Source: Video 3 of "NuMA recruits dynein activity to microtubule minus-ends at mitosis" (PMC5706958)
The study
The authors cut kinetochore-fibers (k-fibers, the microtubule bundles attached to chromosomes) with a laser in living mitotic mammalian cells, creating new microtubule minus-ends inside the spindle, and use imaging to ask which proteins go to those ends and how.

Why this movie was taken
CAMSAP1, reported in earlier work to bind minus-ends directly, is filmed as a comparison for other spindle proteins. A PtK2 cell expresses GFP-CAMSAP1 and its microtubules are labelled with siR-tubulin; no drug or knockout is mentioned. Colours are not stated; presumably GFP is green and tubulin red, with overlap yellow. Single spinning-disk confocal slice. 'X' marks an ablation site, an arrowhead the minus-end made by the cut, and '*' the plus-end of an ablated k-fiber; more than one k-fiber may be marked. The clock is min:s, with 00:00 the first frame after ablation; it runs from -01:03 to 02:40. Frames were typically taken every 7 s before and 3.5 s after ablation. Scale bar 5 µm.

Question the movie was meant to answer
What happens to the GFP-CAMSAP1 signal and to the cut k-fiber after laser ablation, where and when?

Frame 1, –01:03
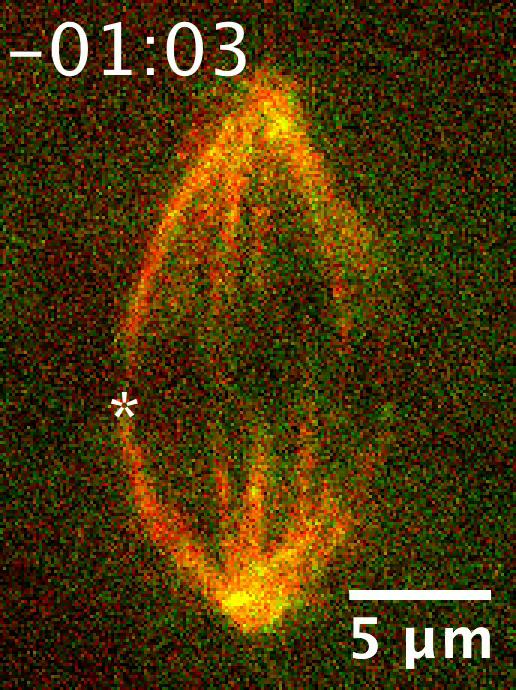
This PtK2 cell has built a bipolar mitotic spindle, probably at metaphase, with poles about 17 µm apart. K-fibers, shown by siR-tubulin, run from each pole toward the equator, where they attach to unlabelled chromosomes through kinetochores. Microtubule plus-ends lie at the kinetochores, while many minus-ends gather near the poles, where motors and crosslinkers hold the bundles together. In PtK2 metaphase spindles, k-fibers generally keep a steady length while tubulin is added at plus-ends and lost near the poles.

No cut has been made yet. The outermost k-fibers of the two half-spindles form an intact, bowed arc along one flank, broken only near the equator, where the asterisk marks the plus-end of the k-fiber to be ablated. GFP-CAMSAP1 overlaps tubulin most strongly at both poles, as expected for a minus-end binder, although microtubules are also densest there. Weaker signal along the fibers could be minus-ends within the bundles, lattice binding or out-of-focus protein.

Cutting will create minus-ends far from the poles, separating minus-end binding from pole enrichment. If CAMSAP1 recognises the ends directly, it should appear at the kinetochore-attached stub soon after the cut. In other work, dynein and NuMA pull such stubs poleward, so the fiber's movement can be compared with CAMSAP1's arrival.

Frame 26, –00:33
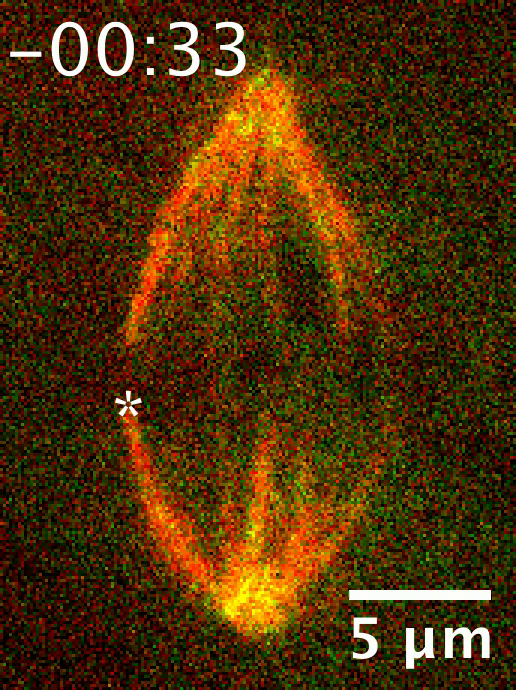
The spindle is holding a metaphase-like steady state before the cut: the poles stay about 17–18 µm apart and the marked plus-end barely moves over 30 s. This fits balanced forces, with tubulin probably still flowing poleward through k-fibers of nearly constant length, though uniformly labelled microtubules cannot show that flux. The marked k-fiber now runs clearly from its plus-end at the asterisk to the nearer pole. The gap to the opposing fiber, roughly 2.5–3 µm, is where an unlabelled chromosome with its sister kinetochores would sit. Some inner k-fibers become clearer and others fade, most likely by tilting through the single confocal slice rather than by growing or disassembling.

GFP-CAMSAP1 stays strongest at the poles, especially the one serving the marked fiber, with no persistent focus partway along that fiber. This is the baseline: a lasting spot there after ablation would point to recruitment to new minus-ends.

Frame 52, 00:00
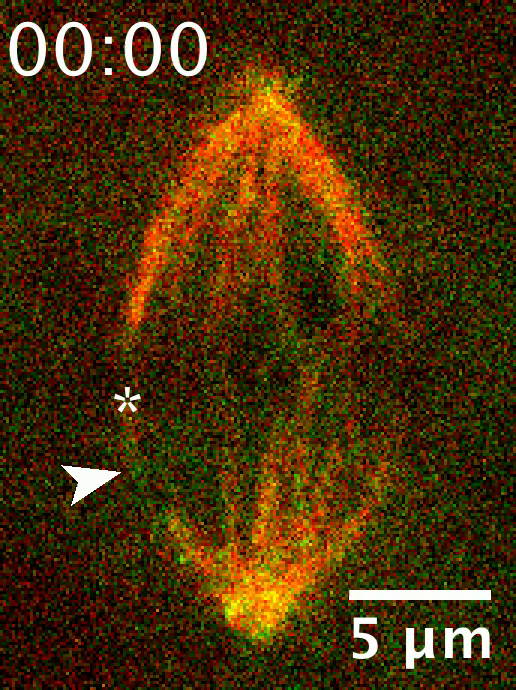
The laser has severed the marked k-fiber, which was still continuous from plus-end to pole at –00:13. A short stub, roughly 2.5 µm long, remains between the plus-end and the arrowhead and should carry the new minus-ends. Its siR-tubulin is now very faint, probably from bleaching around the cut, microtubule loss or tilt out of the slice.

The pole-side remnant ends about 2 µm from the arrowhead and is thinner and dimmer than before. Its new ends are plus-ends, which in other work depolymerise quickly after severing while new minus-ends stay comparatively stable. The gap therefore probably combines direct laser damage with some plus-end shrinkage, which one frame cannot separate.

GFP-CAMSAP1 remains concentrated at the poles and shows no clear focus at the arrowhead yet, so binding is either still building up or below detection. The stub's plus-end has barely moved and the spindle remains bipolar, so no poleward pulling is evident yet.

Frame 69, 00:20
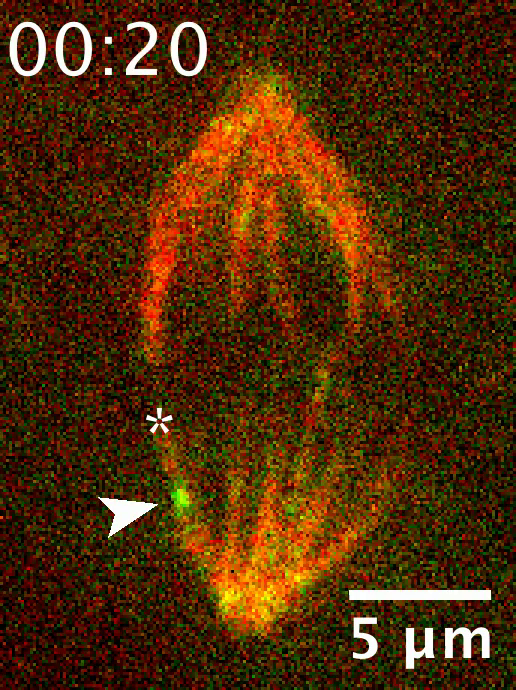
CAMSAP1 recognises the new minus-ends within seconds, before the stub has moved far. A compact GFP-CAMSAP1 focus appears at the arrowhead by 00:04, reaches about three times the fiber's pre-cut signal there by 00:10 and stays on that end through 00:20, while the kinetochore end gains none. This fits direct binding to exposed minus-ends and argues against pole enrichment being only microtubule density.

The pole-side remnant loses a further 0.7 µm or so of tubulin between 00:00 and 00:04, probably by depolymerising from its new plus-ends, as such remnants do in other work (PMC10348741). A weaker GFP spot stands out at its tip at 00:04–00:10 but does not exceed the pre-cut signal there. Tubulin loss may simply unmask it, or it may mark minus-ends lying inside the bundle, since in HeLa k-fibers only about half the microtubules reach the pole (PMC9365394).

The spindle then starts to reincorporate the stub. Its minus-end swings inward by 00:10, the plus-end follows by 00:15–00:20, and the focus ends about 2 µm nearer the pole. Stub length stays near 2.5–3 µm, so the stub is transported rather than shrinking, and tubulin closes the gap. Dynein and NuMA probably pull it, as in other work; CAMSAP1's early arrival does not show that it drives movement. The opposing k-fiber's tip follows by about 1 µm, suggesting the sister kinetochores remain linked.

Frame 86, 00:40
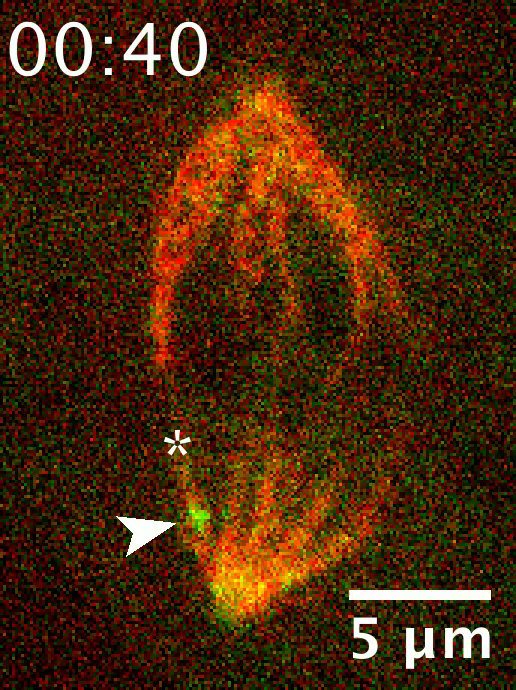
The spindle keeps hauling the severed k-fiber poleward, now more slowly: its CAMSAP1-marked minus-end and its plus-end both move about 1 µm in 20 s, roughly half the earlier rate for the minus-end. Stub length holds near 2.8 µm, so the bundle is still carried as a unit with little net loss at either end. The minus-end now lies about 2.8 µm from the pole centre, down from roughly 4.1 µm, partly because the pole itself shifts slightly toward it. Dynein, probably walking along neighbouring microtubules, could pull both together.

GFP-CAMSAP1 travels with the minus-end and stays compact by 00:40, suggesting that binding sites persist during transport, even if individual molecules exchange.

The opposing k-fiber extends after the stub: its bright tip advances another 0.5 µm or so toward the severed fiber's pole, and the gap to the stub's plus-end widens by only a few tenths of a micrometre at most. The sister kinetochores are therefore probably moving as a linked pair, with little clear sign of extra stretch. Its own pole hardly moves, so this k-fiber has lengthened, most simply by adding tubulin at its kinetochore plus-ends; straightening or tilt could contribute. In other work on PtK2 cells, one sister k-fiber likewise lengthens as the other shortens (PMC10348741).

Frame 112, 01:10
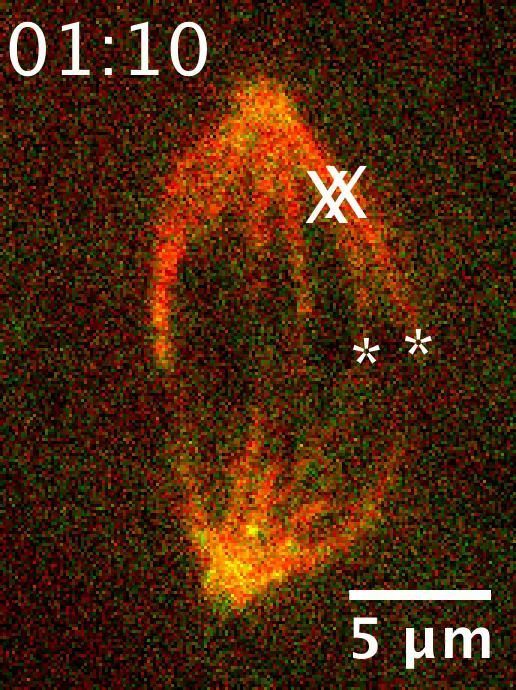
The first severed k-fiber is being absorbed back into its pole. Its CAMSAP1-marked minus-end advances only about 0.7 µm in 30 s while the pole moves a similar distance inward, so their separation falls from about 3 to 1.6 µm. The slower motion suggests that the stub is nearing force balance within the pole-side microtubules; a motor linking minus-end and pole would probably pull each toward the other.

The CAMSAP1 focus is bright through 00:45, weakens and spreads from 00:50, and by 01:10 is barely separable from the pole's signal. Minus-end binding sites may be splaying or becoming covered as they join the pole, but bleaching or drift out of the slice could also dim the focus, so this does not prove CAMSAP1 release.

A second test begins in the opposite half-spindle: by 01:05 two k-fibers on the other flank are targeted near their pole. Tubulin still lies along both toward their plus-ends, and no new CAMSAP1 focus or displacement is evident yet.

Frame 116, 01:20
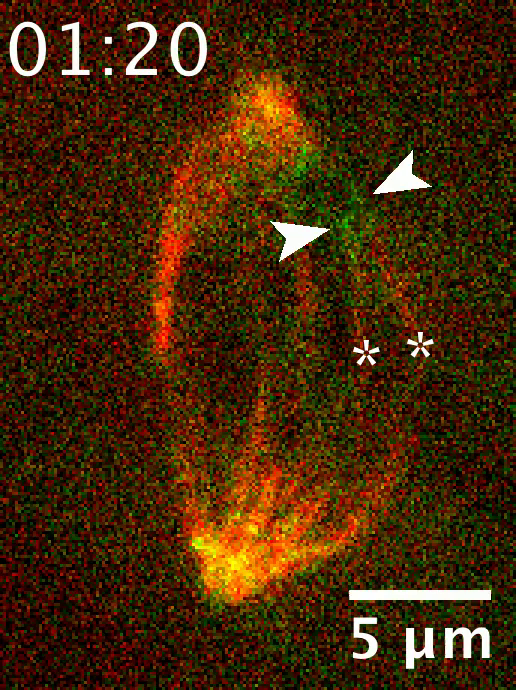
The second cut has separated two k-fibers from their pole, and CAMSAP1 is only beginning to collect on the minus-ends of the kinetochore-attached stubs. Faint, patchy GFP-CAMSAP1 now lies near both arrowheads, clearest at the inner one, where it is modestly above the signal seen at 01:05–01:10. Tubulin between the stubs and the pole has almost disappeared, which makes the remaining GFP stand out, but the local gain near the inner minus-ends fits the rapid binding seen after the first cut. It is more diffuse than that first focus, perhaps because two neighbouring bundles were cut unevenly.

These stubs are longer, roughly 4.5–5.5 µm, and their plus-ends have hardly moved. CAMSAP1 is therefore again appearing before obvious poleward transport. A second GFP patch lies about 2–2.5 µm from the pole, on the pole side of the gap. Its GFP is scarcely brighter than the uncut fiber's was here, so it is mostly unmasked by the loss of tubulin and is not good evidence for new recruitment. It could still include minus-ends that already lay within the bundles.

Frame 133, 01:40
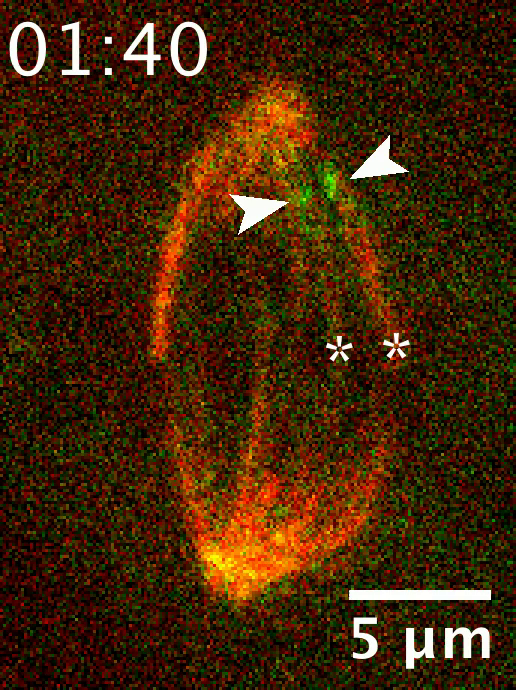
CAMSAP1 loads the minus-ends of the second pair of stubs before the spindle starts drawing them in. GFP-CAMSAP1 condenses into bright, adjoining foci by 01:25 with almost no displacement, and they separate by 01:30 into one per stub, while neither plus-end gains a focus. The patch nearer the pole is already fading at 01:25, so it gives no lasting evidence for another set of exposed minus-ends.

From 01:25 to 01:40 both marked ends swing inward and poleward, ending about 2.8 µm from the pole centre, down from roughly 4.2–4.5 µm; the pole's own inward shift contributes a little. The plus-ends move nearly 1 µm toward the spindle axis but hardly poleward, so minus- and plus-ends part: both stubs lengthen by roughly 0.6 µm. Dynein probably pulls on the minus-ends while kinetochores hold the other end and add tubulin there. Severed PtK2 k-fibers are known to regrow while being carried poleward (PMC10348741), although tilt could exaggerate the change over so short a time. The outer stub's tubulin signal recovers, and its opposing k-fiber tip moves inward too, suggesting sister kinetochores transmit the pull.

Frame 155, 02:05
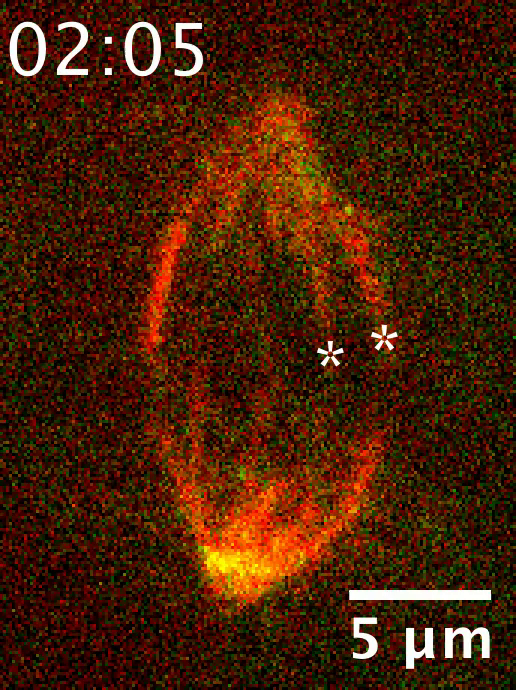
The spindle draws the second pair of stubs into its pole-side microtubules, and their CAMSAP1-marked minus-ends converge. Their foci, about 1 µm apart at 01:40, sit side by side by 01:55 and share one diffuse patch by 02:00, about 2 µm from the pole centre instead of nearly 3 µm. Part of that approach again comes from the pole moving inward. The plus-ends shift only a few tenths of a micrometre, mainly toward the spindle axis. The inner stub reaches about 5.9 µm by 01:55, a further gain of about 0.4 µm, while the outer one stays near 6 µm, so any plus-end growth is now slowing or uneven. Dynein and NuMA probably focus the two minus-ends much as they focus a pole.

Tubulin now runs from both stubs toward the pole, closing the gap without visible shortening. GFP-CAMSAP1 weakens at 02:05, as it did when the first stub reached its pole. The opposite pole stays bright, arguing against cell-wide bleaching, but this pole and a neighbouring uncut k-fiber's polar part also dim. Tilt out of the slice is therefore as plausible as CAMSAP1 dispersing or unbinding.

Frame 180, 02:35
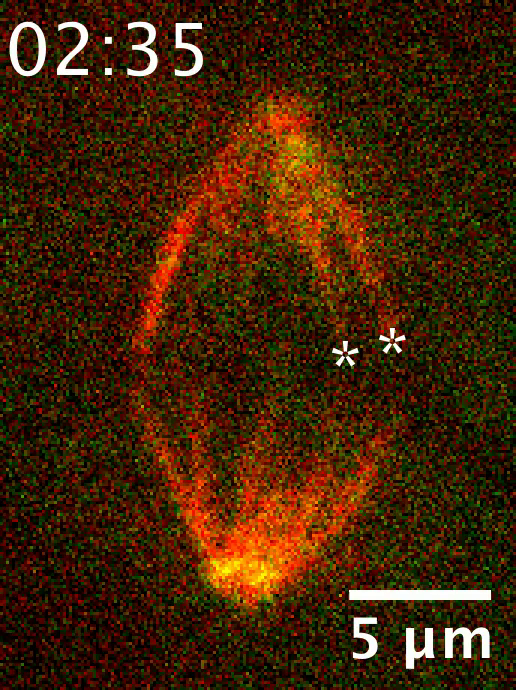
The second pair of stubs is now anchored near its pole, and the hauling has largely stopped. GFP-CAMSAP1 regains a small shared focus by 02:10. It persists through 02:30 about 1.3 µm from the pole centre, then becomes more diffuse and about 0.2 µm closer by 02:35. The dimming at 02:05 was therefore at least partly temporary, which favours tilt out of the slice over lost binding. Minus-end binding sites probably persist within the rejoined fibers, although exchange or later loss remains possible.

Tubulin links both stubs to the pole. Their plus-ends move about 0.3–0.5 µm outward from the spindle axis without net poleward travel, and the uncut k-fiber on the opposite flank bows outward too. The spindle therefore broadens slightly while keeping its length, probably because reconnected fibers again bear balanced loads. Dynein and NuMA may maintain these connections, but neither is visible here.

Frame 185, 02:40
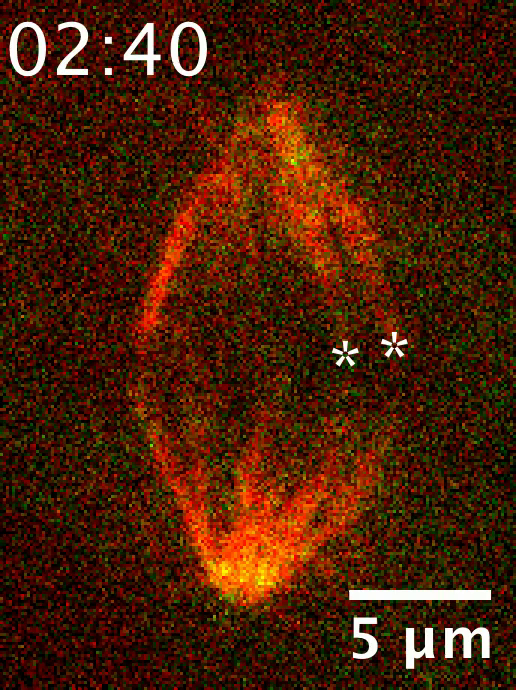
The spindle holds its repaired, bipolar shape over these last 5 s. Both plus-ends of the second pair stay within about 0.1–0.2 µm of where they were, and tubulin still runs from each stub to its pole, so pulling and kinetochore resistance appear balanced. The first severed k-fiber, at the other pole, also remains continuous from near the equator to that pole.

GFP-CAMSAP1 still marks the shared minus-end region of the second pair, about 1 µm from the pole centre. The slightly closer position seen at 02:35 has held, so the minus-ends may have settled a little further into the pole, and the persisting signal argues against wholesale release. The uncut k-fiber in this half-spindle fades near the pole, most likely by tilting out of the slice.

Across both cuts, CAMSAP1 reached new minus-ends within seconds, before much poleward movement, and travelled with them into the pole region. This supports direct end recognition, while the force generator, probably dynein with NuMA, remains unseen.

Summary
This PtK2 spindle balances k-fiber pulling against kinetochore attachment, and poleward transport repairs breaks in that linkage. Before ablation, GFP-CAMSAP1 was enriched at both poles. By 00:00 the laser had severed one k-fiber. CAMSAP1 marked the stub's new minus-end by 00:04 and strengthened by 00:10, while the pole-side remnant lost a further 0.7 µm or so of tubulin. The roughly 2.5–3 µm stub then moved poleward at nearly constant length through 00:40, the opposing k-fiber extended after it, and the CAMSAP1 focus became barely separable from the pole's signal by 01:10.

Two k-fibers in the opposite half-spindle were targeted around 01:05–01:10. CAMSAP1 was faint near their minus-ends at 01:20 and formed bright foci by 01:25. Those ends moved inward and poleward and converged by 02:00, while their plus-ends stayed near the equator, so the stubs lengthened. By 02:40 tubulin again linked the stubs to their pole. CAMSAP1 probably binds exposed ends directly, while dynein with NuMA, not imaged here, probably pulls. The poles ended about 1.3 µm closer together, though tilt could contribute.

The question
The movie answers this clearly for location and order. GFP-CAMSAP1 accumulates at newly made minus-ends within seconds, not at stub plus-ends. After the first cut, no focus is evident at 00:00, but one appears by 00:04 and is strong by 00:10. After the second, a weak gain at 01:20 becomes obvious at 01:25 and resolves into one focus per stub by 01:30. Weaker, short-lived GFP spots on the pole-side remnants barely exceed or stay below the pre-cut signal and stand out mainly because tubulin is lost. Recruitment precedes most transport. Both sets of minus-ends then move toward their poles (00:10–01:10 and 01:25–02:05) without stub shortening, and tubulin rejoins them. The answer is partial for mechanism: direct binding is supported, not proven; the motor is unseen; and later dimming cannot distinguish release from tilt or bleaching. In the companion movie of a NuMA-knockout RPE1 cell, CAMSAP1 still marks a cut end by 00:05 but that end is not carried to a pole, which fits CAMSAP1 binding without NuMA and NuMA being needed for transport.

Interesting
1. The first k-fiber may regrow after repair as its chromosome recenters. Tubulin on its flank extends about 4.5–5 µm from the pole at 01:10 but about 6–7 µm at 02:40. The opposing k-fiber's tip supports this: it advances about 1.3 µm while the stub is hauled, then withdraws by about 0.5 µm or more, as if sister k-fibers trade length. Confidence is moderate, because fiber identity and tilt are uncertain. Photoactivated tubulin, a kinetochore marker and z-stacks would test this.

2. The short stub moved poleward almost as a unit, whereas the longer pair's minus-ends moved while their plus-ends stayed, adding roughly 0.5–1 µm of length in 30 s. This is faster than the 0.85 µm/min average regrowth reported for cut PtK2 k-fibers over five minutes (PMC10348741), so tilt may contribute. Cut position may determine whether pulling moves the chromosome or is absorbed by plus-end growth. The cause is uncertain with two cuts. Cutting at graded distances, with a kinetochore marker and with or without dynein inhibition, would test this.

3. GFP-CAMSAP1 looked stronger relative to tubulin at fresh ends than at poles (00:20). Native minus-ends may be capped or occupied by other proteins; in vitro, CDK5RAP2 suppresses CAMSAP binding to γ-TuRC-anchored minus-ends (PMC10940162). Confidence is moderate to low, since tubulin bleaching inflates the ratio. Calibrated GFP intensity alongside γ-tubulin imaging or depletion would test this.

